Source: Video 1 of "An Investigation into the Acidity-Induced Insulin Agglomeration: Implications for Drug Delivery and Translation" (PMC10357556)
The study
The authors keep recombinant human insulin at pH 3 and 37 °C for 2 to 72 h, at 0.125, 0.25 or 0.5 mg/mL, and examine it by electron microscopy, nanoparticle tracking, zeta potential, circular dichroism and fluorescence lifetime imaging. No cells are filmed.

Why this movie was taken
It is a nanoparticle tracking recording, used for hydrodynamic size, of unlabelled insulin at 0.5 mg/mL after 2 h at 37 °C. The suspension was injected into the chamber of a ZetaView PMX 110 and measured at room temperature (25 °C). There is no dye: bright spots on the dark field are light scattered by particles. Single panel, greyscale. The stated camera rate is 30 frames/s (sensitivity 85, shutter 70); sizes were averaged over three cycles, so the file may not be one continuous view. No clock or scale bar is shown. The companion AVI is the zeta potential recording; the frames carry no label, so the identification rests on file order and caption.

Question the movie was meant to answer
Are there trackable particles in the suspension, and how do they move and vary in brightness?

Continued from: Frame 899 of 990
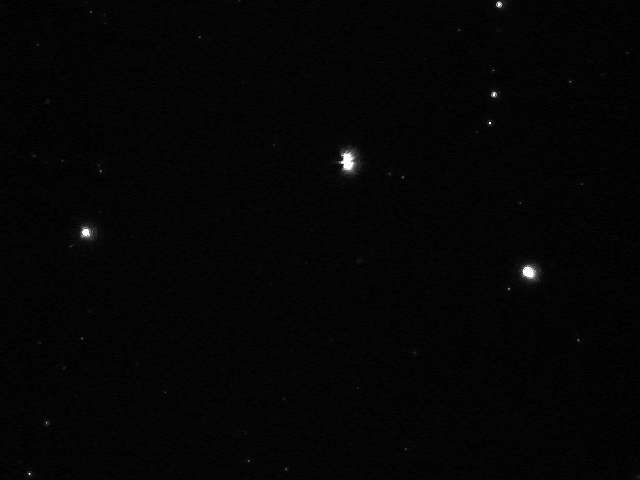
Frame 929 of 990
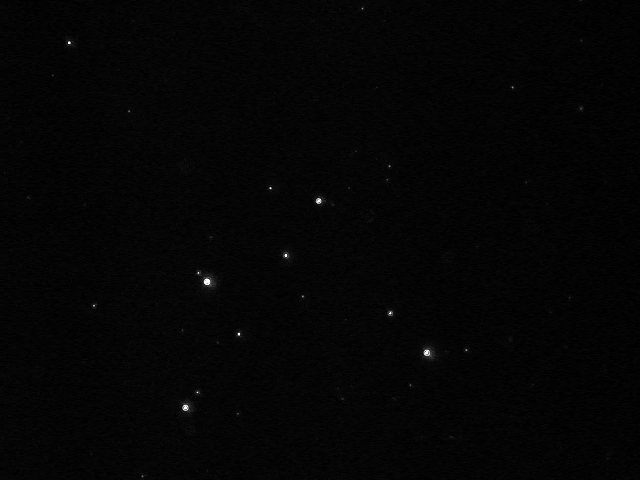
The insulin assemblies now belong to an eleventh sample volume, reached on the roughly 90-frame schedule, so the star-like assembly was left behind rather than broken up. If no further switch occurs, this completes the eleven-position scan proposed earlier. This volume holds compact, ringed scatterers and no comparably large lobed patch, showing again that the largest assemblies are unevenly sampled.

Shared flow is weak here, about a third of its speed in the middle volumes. It has risen and then fallen smoothly across the scan, as liquid would if the positions step through a channel, fastest in the middle and slow near each wall. The bright left-central assembly nevertheless moves steadily up and rightward, probably at a depth with faster flow, because Brownian steps should wander more. Its brightness is nearly constant, suggesting a compact shape.

A bright particle just below it fades to near invisibility within about a quarter of a second. Just above the centre, another flares from faint to bright and ringed within about a sixth of a second while hardly moving sideways. Rotation fits these better than slow depth drift, and insulin addition is implausible. The lower-right assembly strengthens, dims sharply and recovers, also favouring tumbling. Its upper-left neighbour instead brightens gradually, perhaps entering focus. No fusion or breakup is evident.

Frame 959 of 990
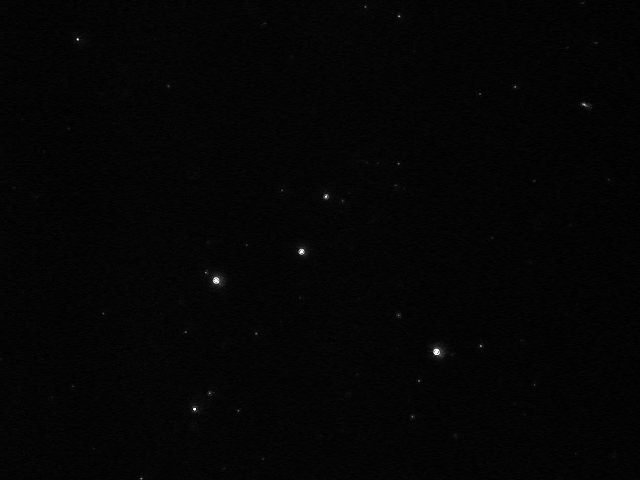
The insulin assemblies are still turning and drifting within the eleventh volume, with no visible fusion or breakup. The clearest event is a flash: a barely detectable particle left of the compact one below centre becomes about ten times brighter, with a halo, at frame 949 and is faint again by 951, so the flash lasts about a tenth of a second or less. Its position continues the path of the particle that was bright when this volume first came into view and then faded. It hardly moves sideways and its neighbour does not change, so neither insulin addition nor merger explains it. An irregular aggregate briefly turning toward an orientation that scatters strongly does, and it shows that even a faint point can be a large assembly.

The lower-right assembly collapses and rebuilds over most of a second, also favouring rotation. The lower-left one fades more gradually to a compact spot, perhaps leaving focus.

About half of the shared rightward drift comes in one step at the start, when the lower-right dimming and another scatterer's fading also occur, fitting another unrecorded gap. Two particles near the centre travel almost twice as far as the brightest assemblies, so unequal flow or Brownian motion remains.

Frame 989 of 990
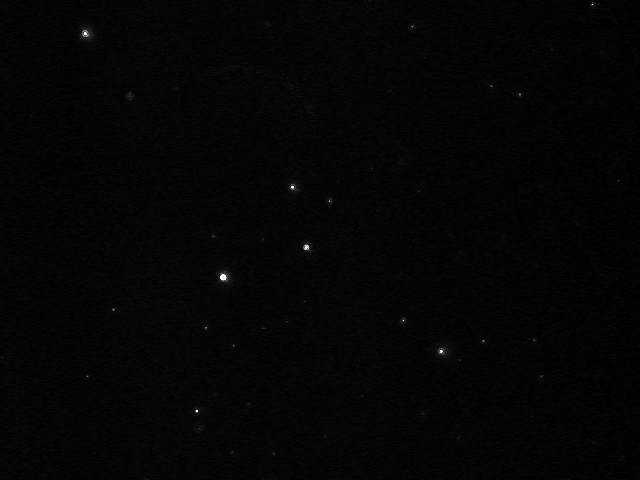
The insulin assemblies finish the recording still diffusing and turning in the eleventh volume, with no visible fusion or breakup. No further switch occurs, so the file matches one eleven-position scan.

In the first sixth of a second, the ringed particle above centre nearly vanishes while a faint one to its left sharpens. They are separate particles, not one that leapt. The lower-right assembly dims, the upper-left one brightens and the elongated streak disappears, all around another one-second join. Taken over the whole field, nearly half the mean drift falls in that single step, and the particles scatter relative to one another as much as at every other join. The bright left-central assembly barely moves then, but a Brownian step in 0.6 s can cancel so weak a drift, so it does not count against a gap. The lower-right assembly later recovers and dims again, favouring tumbling. A broad, faint arc at the end is probably defocused or stray light, not a fibril.

Overall, the suspension contains sparse, heterogeneous, trackable particles after 2 h. Their relative spread grows in proportion to time within each continuous second, as true diffusion requires. Seconds-long views cannot show how they formed, and scattering alone cannot prove that every one is insulin.

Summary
At pH 3, insulin should be small, positively charged species, mainly dimers with some tetramers and monomers (PMC5751154). Warming can expose hydrophobic surface and let a minority assemble. This 0.5 mg/mL suspension, after 2 h at 37 °C, contains sparse assemblies large enough to scatter visibly, while most protein is probably too small to see.

The 990 frames (about 33 s of footage at 30 frames/s) sample eleven chamber volumes, replaced every 90 frames, so successive views are not a time course. Each volume is three continuous one-second clips: at every thirtieth frame the same particles step forward and spread apart by about 0.6 s worth of motion, which fits unrecorded gaps between three cycles and not flow pulses. Within clips, relative spread grows in proportion to time, as Brownian diffusion requires. The shared flow rises about fourfold from the first volume to the middle ones and falls again, as in a channel that flows fastest at mid-depth.

Many particles flare, dim and recover within a tenth of a second to a second while others stay steady, favouring tumbling of irregular aggregates; slower fades fit changing depth. Large lobed or rayed assemblies appear in several volumes (frames 91–179, 451–539, 541–629, 811–899), and a giant scatterer leaves with the flow between frames 631 and 719. I saw no clear fusion or breakup; one close pair in the ninth volume (frames 751–809) stayed unresolved.

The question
Yes, there are trackable particles in all eleven volumes: frames 85, 329, 569, 809 and 989 each show a few intense scatterers among many faint ones. They move by Brownian diffusion on top of a shared drift that differs between volumes and particles. Averaged over many tracks, the brightest particles diffuse about half as fast as the faintest, so they are larger on average, perhaps twofold in hydrodynamic diameter. Absolute sizes need the missing length scale. Brightness in a single frame is still a poor guide to one particle's size: the lobed assembly falls about forty-fold near frame 112, and a faint particle flashes tenfold at frame 949 and is faint by 951. The movie cannot prove that every particle is insulin, and shows neither fibrils nor aggregate formation.

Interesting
1. Rapid, reversible flashing (frames 91–179, 361–449, 949) beside particles that vary by only a few per cent suggests that irregular and compact assemblies already coexist at 2 h. Confidence is moderate to good that the fast flashes are rotation, because lamp flicker and depth drift do not fit. Depolarised dynamic light scattering, or tracking beside spherical beads, would test it.

2. Large, rough assemblies recur but are unevenly distributed. They could be loose insulin clusters, perhaps amorphous or early spherulite-like. Human insulin spherulites do grow in acid at 37 °C, but in other work after about 20 h at 5 mg/mL (PMC9392779), and the star's changing rays argue against fixed radial fibrils. Confidence that they are large and irregular is moderate, and that they are insulin is low. Freshly filtered buffer and unheated insulin controls, thioflavin T fluorescence tracking and correlative electron microscopy would help.

3. Joining remains open. One pair kept its spacing and orientation across two gaps (frames 271–359), which suggests a joined aggregate, and another stayed close after meeting (frames 745–809), while a third approach ended in separation (frames 271–299). Charge repulsion at pH 3 could limit sticking, but confidence is low: encounters are few and depth is unresolved. Three-dimensional tracking for minutes at different salt concentrations and pH, alongside zeta potential, would test whether screening the charge makes particles join.

